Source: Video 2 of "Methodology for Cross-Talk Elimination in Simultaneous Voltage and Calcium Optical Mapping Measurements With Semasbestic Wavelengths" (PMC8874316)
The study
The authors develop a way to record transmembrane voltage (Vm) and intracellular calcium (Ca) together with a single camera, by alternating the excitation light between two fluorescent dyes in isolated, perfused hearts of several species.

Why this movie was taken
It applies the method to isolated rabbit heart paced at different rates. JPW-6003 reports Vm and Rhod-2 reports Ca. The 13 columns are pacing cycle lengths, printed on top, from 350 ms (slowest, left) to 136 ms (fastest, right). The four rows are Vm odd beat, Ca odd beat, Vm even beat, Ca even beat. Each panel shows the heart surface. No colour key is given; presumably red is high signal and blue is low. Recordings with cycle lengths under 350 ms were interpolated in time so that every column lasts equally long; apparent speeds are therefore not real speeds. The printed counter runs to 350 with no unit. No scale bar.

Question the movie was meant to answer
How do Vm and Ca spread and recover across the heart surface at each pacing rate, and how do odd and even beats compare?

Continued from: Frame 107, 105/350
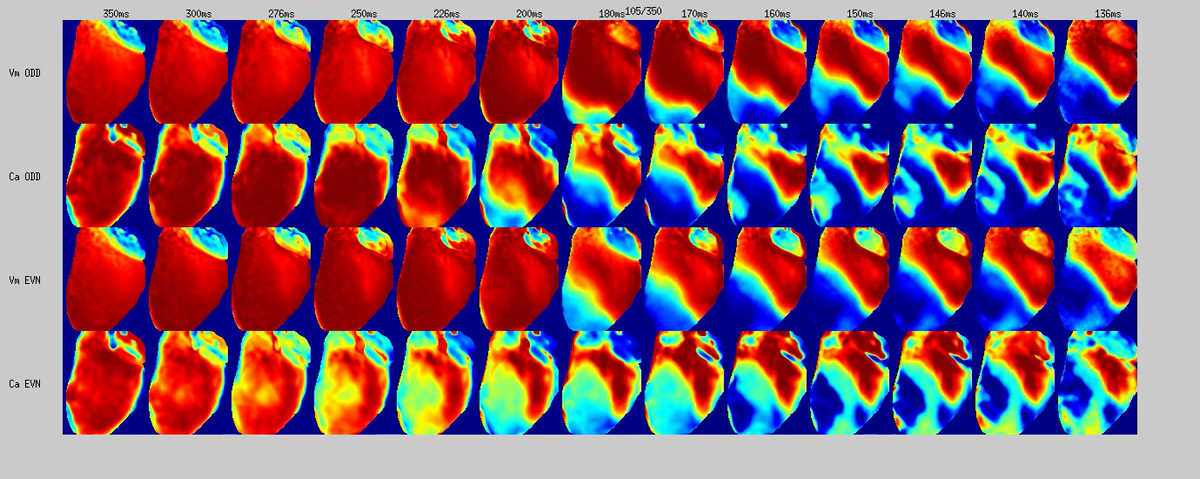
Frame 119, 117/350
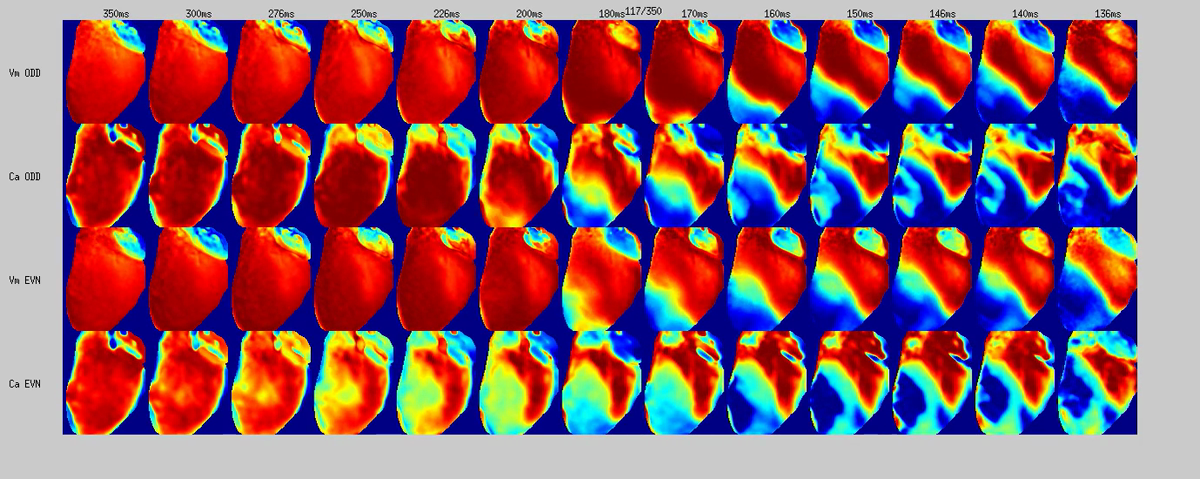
Activation is now finishing at 180 ms, but only on odd beats. JPW-6003 shows that wave covering the apex, with 170 ms odd close behind, while the 180 ms even wave is still pushing apically along two lobes. Similar bulges now appear on 170–150 ms even beats, further suggesting that tissue structure or a deeper activation route shapes the front.

Rhod-2 completes the familiar sequence at faster rates. On odd beats the lower ventricle fills with Ca at 200 ms, and at 180 ms Ca climbs in place there while the apex, just excited, remains low. Even beats at 226–200 ms barely rise under full depolarization, so their deficit now looks like weak release rather than late release.

At 180 ms even, Vm is already slipping near the base while the apex is still activating. This is probably early repolarization, and it would make recovery uneven across the ventricle, a condition known to favour conduction block. Odd-beat Vm also eases slightly in the upper ventricle down to about 226 ms.

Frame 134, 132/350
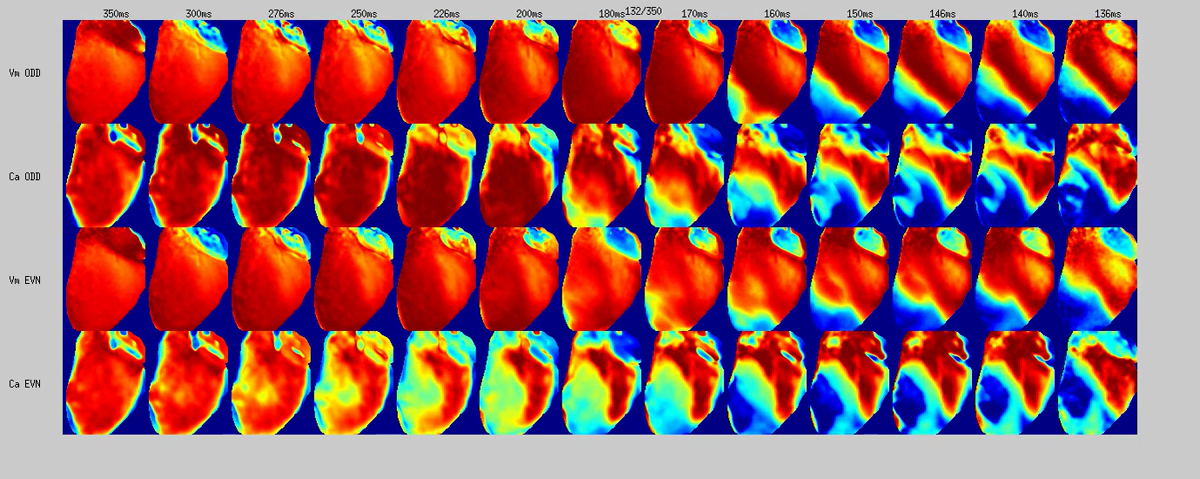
At 350 ms the presumed atrial appendage now fires while the ventricle is still depolarized. JPW-6003 shows excitation crossing the appendage from its ventricular-base side within about ten clock steps, on both beats at nearly the same time. That regular timing fits either retrograde conduction from the paced ventricle or an atrial rhythm close to 350 ms. Neighbouring rates show no such event yet.

In the ventricle, upper Vm keeps slipping at 350–276 ms as repolarization advances, and odd-beat Ca at 350 ms begins to fall, so Ca uptake and extrusion are probably overtaking release.

At 180 ms the even wave finally covers the apex, yet Ca there stays intermediate. On odd beats, Ca saturates the lower ventricle at 200 ms, climbs at 180 ms and begins a patchy rise at 170 ms. Delayed excitation therefore does not fully explain weak even-beat release. The 160 ms odd wave reaches the apex along one flank, while 160–146 ms even fronts advance through separate lobes.

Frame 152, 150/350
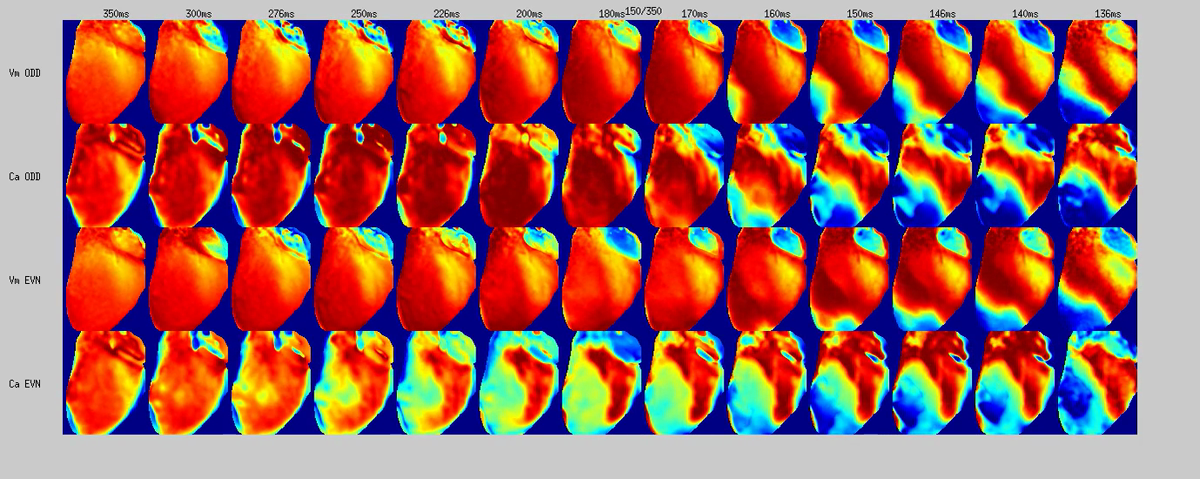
The clearest change is in the presumed atrial appendage, which now fires at 300 ms too. JPW-6003 shows excitation entering it from the ventricular-base side on the even beat. If one clock step at 350 ms is about 1 ms, the delay after scaling is about 120 ms at 350 ms and 130 ms at 300 ms. Such similar delays favour retrograde ventriculoatrial conduction, slightly slower at the faster rate, as expected of the AV node. At 350 ms its Vm is already falling as its Ca rises.

Ventricular repolarization deepens along the upper ventricle, now clearly down to 160 ms on both beats, while the lower ventricle stays more depolarized.

At 170–160 ms the even waves finish covering the apex, yet Ca there stays intermediate. Odd-beat Ca fills the lower ventricle at 180 and mostly at 170 ms, and at 160 ms brightens in place ahead of its main front. Yet the 160 ms odd wave still lags along one apical flank, reversing the order at 180–170 ms. Activation timing and Ca release therefore need not alternate together, and local recovery probably differs between flank and mid-ventricle.

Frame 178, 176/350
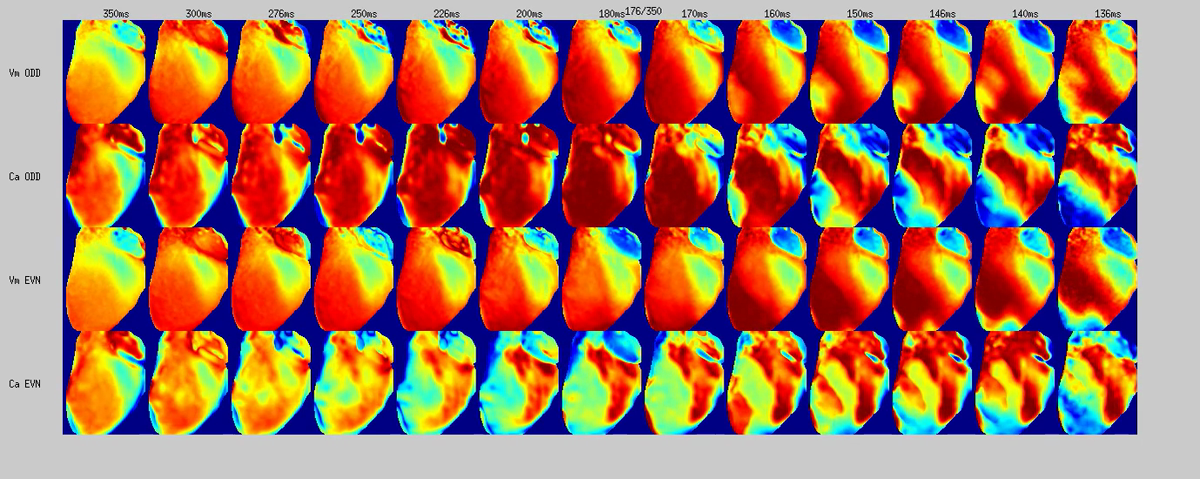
At 160 ms, lower-ventricular Ca alternation now appears spatially discordant. On the odd beat, Rhod-2 fills the mid and lower ventricle while the late-excited apical flank lags. On the even beat that flank becomes Ca-rich, and the mid-ventricle stays intermediate. Neighbouring regions thus alternate in opposite phase, so muscle that released strongly one beat probably has too little recovered Ca release or membrane excitability for the next. At 150–140 ms the flank stays low in Ca on odd beats but begins a streaky rise on even ones. JPW-6003 shows odd-beat excitation reaching the apex, yet depolarization remains weaker in the flank, whereas even-beat activation there is strong and almost complete.

At longer cycles, repolarization deepens in the upper ventricle below the appendage, with Ca falling on that side at 350–276 ms, so relaxation follows voltage recovery.

The appendage now fires at 300 ms (odd) and on both 276 ms beats, after roughly the same real delay, supporting retrograde conduction. It also fires on the 226 ms even beat, too early for that delay, so retrograde conduction cannot explain every rate.

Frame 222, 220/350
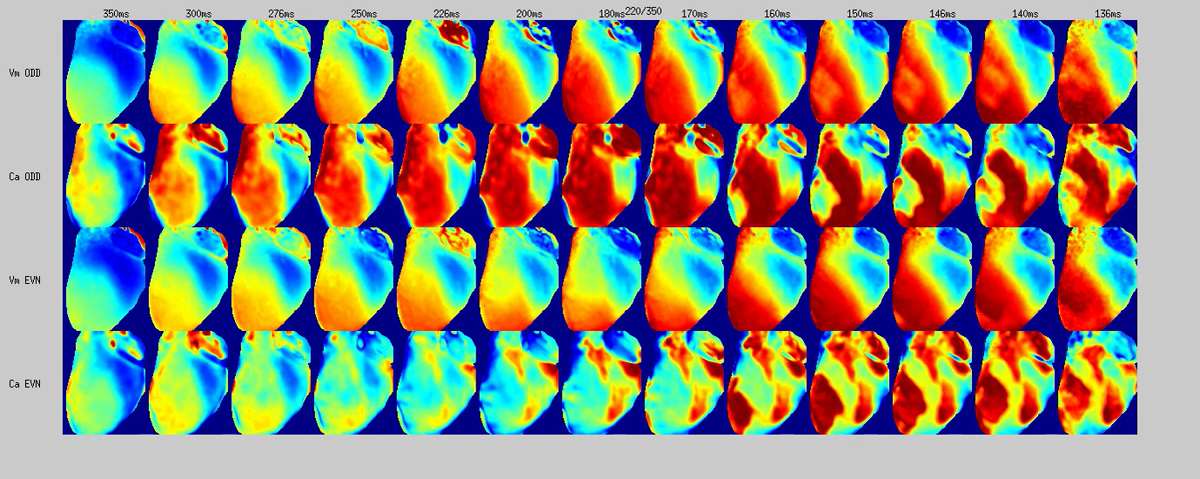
At slow pacing the ventricle is now repolarizing rapidly as outward K currents dominate. At 350 ms, JPW-6003 falls first below the appendage, then across the base and toward the lower ventricle, while Rhod-2 there remains intermediate: Ca clearance trails voltage.

At 276–250 ms, odd and even beats have repolarized equally in the lower ventricle, yet odd-beat Ca is far higher, so Ca alternates here while voltage barely does. At 200–180 ms, even beats repolarize well ahead of odd beats, whose lower ventricle stays strongly depolarized and Ca-rich. Action potential duration therefore alternates with Ca only at faster pacing. Larger odd-beat Ca release may prolong depolarization through inward Na/Ca exchange current; the order of onset fits this but does not prove it.

At 160–140 ms, the discordant pattern is now nearly complementary. The even-beat apical flank fills with Ca under sustained depolarization; on odd beats Ca stays high in the mid-ventricle and only intermediate in most of the flank. The flank's earlier slow rise was thus partly late release.

The appendage fires on odd beats at 250 and then 226 ms, again after roughly 135 ms. At 250 ms the even beat shows no matching event, possibly alternate-beat retrograde block in the AV node.

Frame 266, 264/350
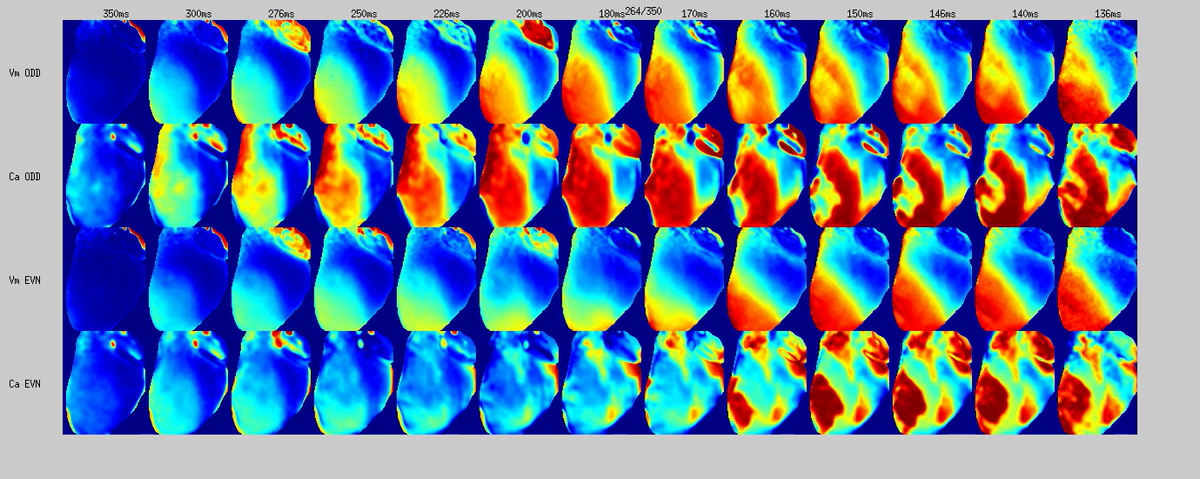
At 350 ms the ventricle has finished repolarizing: JPW-6003 is near rest on both beats, while Rhod-2 remains faintly raised in the lower ventricle, mostly on odd beats. Ca clearance by SERCA and Na/Ca exchange therefore outlasts the action potential.

From 300 to 170 ms, even beats recover ahead of odd ones, but the lead is small at 300–276 ms, where the odd beat was also excited about 3 ms later. Time to half-repolarization is then the same on both beats, and becomes shorter on even beats by about 4 ms at 250, 11 ms at 226 and 27 ms at 200 ms. By 250–200 ms even-beat Ca is largely cleared, while odd-beat Ca stays high in muscle still partly depolarized. Ca alternation thus appears at longer cycles than clear duration alternation, as in earlier rabbit hearts (PMC5655020).

At 150–140 ms, odd-beat Ca slowly rises along the apical edge of the flank, curving around a lower-Ca core. Even-beat flank Ca persists. Late, partial release probably blurs the alternation at this border.

The appendage fires at 200 ms, strongly on odd and weakly on even beats, after about 140 ms, supporting retrograde conduction. At 276 ms it fires a second time on both beats, roughly 50 ms after the first. Atrial muscle is unlikely to recover that fast, so averaging beats with different atrial timing is a likely cause.

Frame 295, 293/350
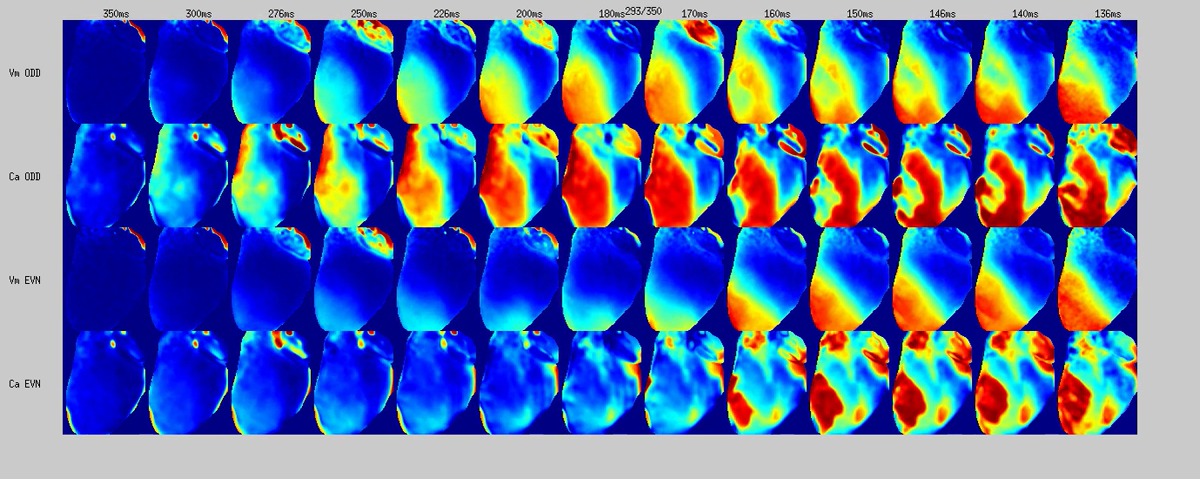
Odd beats are now running short of recovery time. At 300–276 ms, JPW-6003 falls to or close to rest on even beats, with odd beats trailing, yet odd-beat Rhod-2 stays clearly raised in the lower ventricle and along the margin opposite the appendage. Ca clearance thus outlasts repolarization. At 200–170 ms, odd-beat muscle remains depolarized and Ca-rich while even beats approach rest, probably setting up the residue the next even beat inherits. At 150–136 ms, Vm eases only slightly and the complementary Ca regions persist.

The appendage fires on the odd beat at 170 ms and starts to at 160 ms, after about 135–140 ms, again from its ventricular-base side. Even beats there show no match, suggesting 2:1 retrograde conduction. The early 140 ms even-beat firing falls about 150 ms after the preceding odd stimulus, so it fits the same route; the early 136 ms odd-beat one, about 157 ms after an even stimulus, probably does too. The 180 ms odd-beat firing, about 206 ms after the even stimulus, does not. At 250 ms it fires again on the odd beat, and for the first time on the even beat, near 190–207 ms, a similarly long delay that remains unexplained.

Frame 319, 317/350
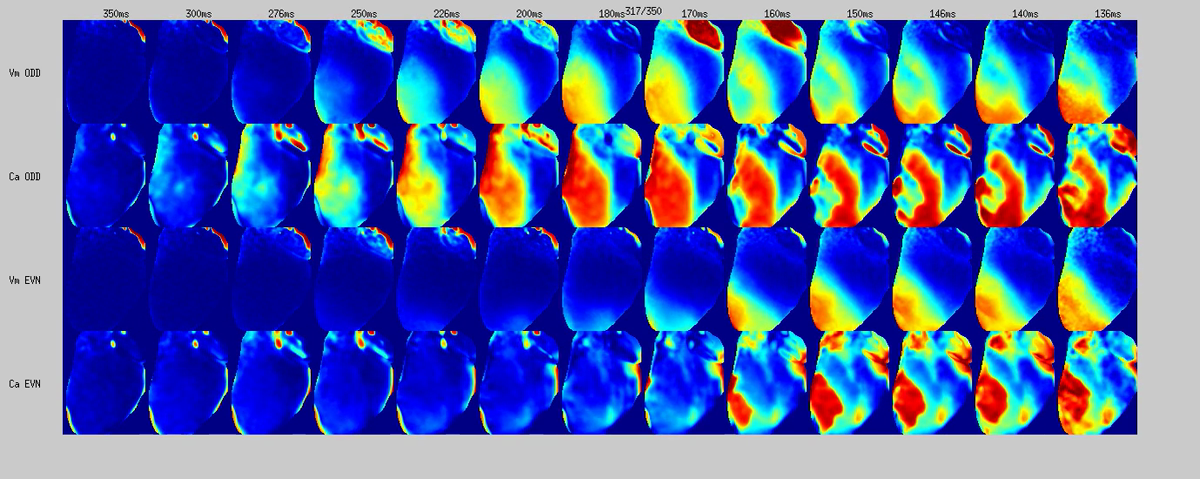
At 276–250 ms, odd-beat muscle is now completing repolarization, while at 200–170 ms it is running out of cycle. Even-beat Vm has reached or approached rest from 350 to 180 ms, leaving a faint apical remnant at 170 ms. On odd beats, Rhod-2 falls in place through the lower ventricle at 276–226 ms but stays high at 200–170 ms under easing depolarization. With under 20 ms left there, clearance probably cannot finish before the even stimulus. At 160–136 ms both beats recover only slightly, and their complementary Ca regions persist.

The appendage finishes depolarizing on the 160 ms odd beat and starts to at 150 ms, near 136 ms after stimulation, further supporting retrograde conduction. At 226 ms it fires again on the odd beat and begins to on the even one, near 200–205 ms. Similar timing at 276–250 ms suggests this later event also follows the ventricular beat, perhaps through a slower retrograde route, though averaging or motion remains possible. Appendage Ca rises at 250 ms even as its Vm falls, again trailing voltage.

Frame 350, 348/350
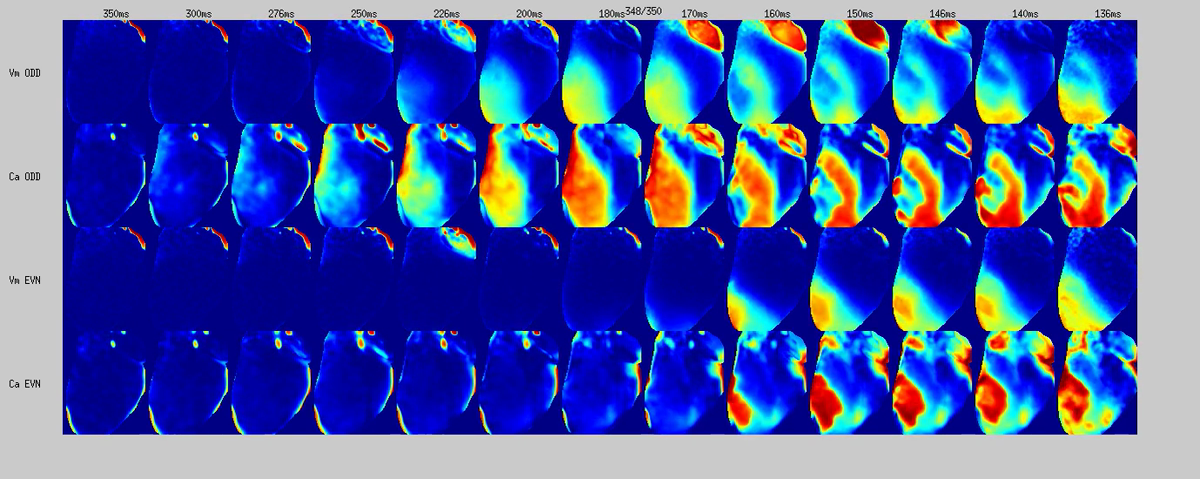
The ventricle is reaching the end of each cycle, so this state is what the next stimulus meets. On 200–170 ms odd beats, JPW-6003 has eased but the lower ventricle remains partly depolarized, and Rhod-2 is only beginning to fall. The following even beat therefore starts with unrecovered membrane and leftover Ca. Even beats at 180 ms and slower end near rest, which explains why their odd partners begin well recovered and probably helps sustain the alternation.

At 160–136 ms, even beats end with the apical flank still depolarized and Ca-rich. The next odd wave must enter that flank, which probably explains its late activation and weak release there at 160 ms.

The appendage fires fully on the 150 ms odd beat and begins at 146 ms, near 140 ms after stimulation; at 140 ms that delay falls into the even beat, matching its early firing there. At 226 ms its later depolarization fades after a patchy, partial rise, keeping averaging or motion plausible.

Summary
The ventricle is a sheet of gap-junction-coupled myocytes in which depolarization triggers Ca release from the sarcoplasmic reticulum; K currents then repolarize the membrane while SERCA and Na/Ca exchange clear Ca. Each beat starts at one upper-ventricular focus (clock 15) and spreads as an oblique ellipse, probably faster along fibres (28–41). At 350 ms excitation covers the ventricle by 59 and Ca by about 93; repolarization starts in the upper ventricle, is obvious by 176 and is complete by 264, with Ca clearing last.

Faster pacing cuts into recovery. From 300–276 ms odd beats have larger lower-ventricular Ca transients (81–93); clearly longer depolarization joins only from about 250–226 ms and is large at 200–170 ms (220–317). At 200–170 ms odd beats end with the lower ventricle depolarized and Ca-rich (348), so the even beat starts incompletely recovered and releases less. Even beats down to 180 ms end near rest, which restores the next odd beat. At 160 ms and below, the apical flank alternates opposite to the mid-ventricle (176–348).

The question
The movie answers most of this. Vm spreads from the pacing site, Ca follows within depolarized muscle (15–93), and Ca recovers after Vm (220–348). Rescaled to real time, the lower apical muscle is excited about 51 ms into the cycle from 350 down to 200 ms, then later: 55 (odd) and 58 ms (even) at 180 ms, 64 and 68 ms at 140 ms. Conduction therefore slows only at fast pacing, and alternates at 180–170 ms (93–117). Odd and even beats nearly match at 350 ms, apart from a 1–3 ms difference in activation path. Ca alternation is weak at 300 ms, clear at 276 ms (93), of one sign across the lower ventricle down to 170 ms, and discordant from 160 ms (176, 348). Half-repolarization time is unchanged at 300–276 ms, but differs by 11 ms at 226 and about 42 ms at 180 ms in mid-ventricle.

Every site is apparently displayed on one range shared by both beats, so odd–even amplitude at a site can be compared, but amplitudes at different sites cannot. Ca alternating at longer cycles than duration matches earlier rabbit hearts (PMC5655020) and favours a Ca origin without proving it.

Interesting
1. The lower ventricle's Ca brightens in place ahead of the main Ca front (50–105, several rates). Its excitation is itself nearly simultaneous: at 350 ms (odd) the wave takes about 25–33 ms from the pacing site to mid-ventricle, but only about 7 ms over a similar distance beyond, and Ca follows 13–15 ms later there against 5–6 ms in the upper ventricle. Deeper layers or Purkinje fibres may excite it. The pattern is strong, the cause uncertain. Transmural electrodes, or endocardial ablation, could test it.

2. The presumed atrial appendage is excited from its ventricular-base side after many ventricular stimuli, with a delay rising from about 120 ms at 350 ms to 140 ms at 200–160 ms and 150 ms at 140 ms; at 170–140 ms it follows odd beats only (132–348). This suggests retrograde AV conduction, slowing and becoming 2:1. The paper's companion recording also shows one firing per two beats, its delay growing from about 140 to 156 ms. I am fairly confident; firings near 190–207 ms at 276–226 ms, and at 180 ms, are unexplained, and some may reflect averaging. Atrial electrograms and AV-node ablation would test it.

3. Between 170 and 160 ms the apical flank switches phase. At 160 ms its odd beat is excited late into leftover depolarization and Ca, yet odd mid-ventricular release is large (150–176). Local recovery or conduction slowing may place the boundary. The reversal is clear, its mechanism is not. In earlier rabbit hearts, moving the pacing site changed the alternans pattern (PMC5655020), which favours a role for conduction; slowing Ca cycling with ryanodine or thapsigargin would test Ca's role.

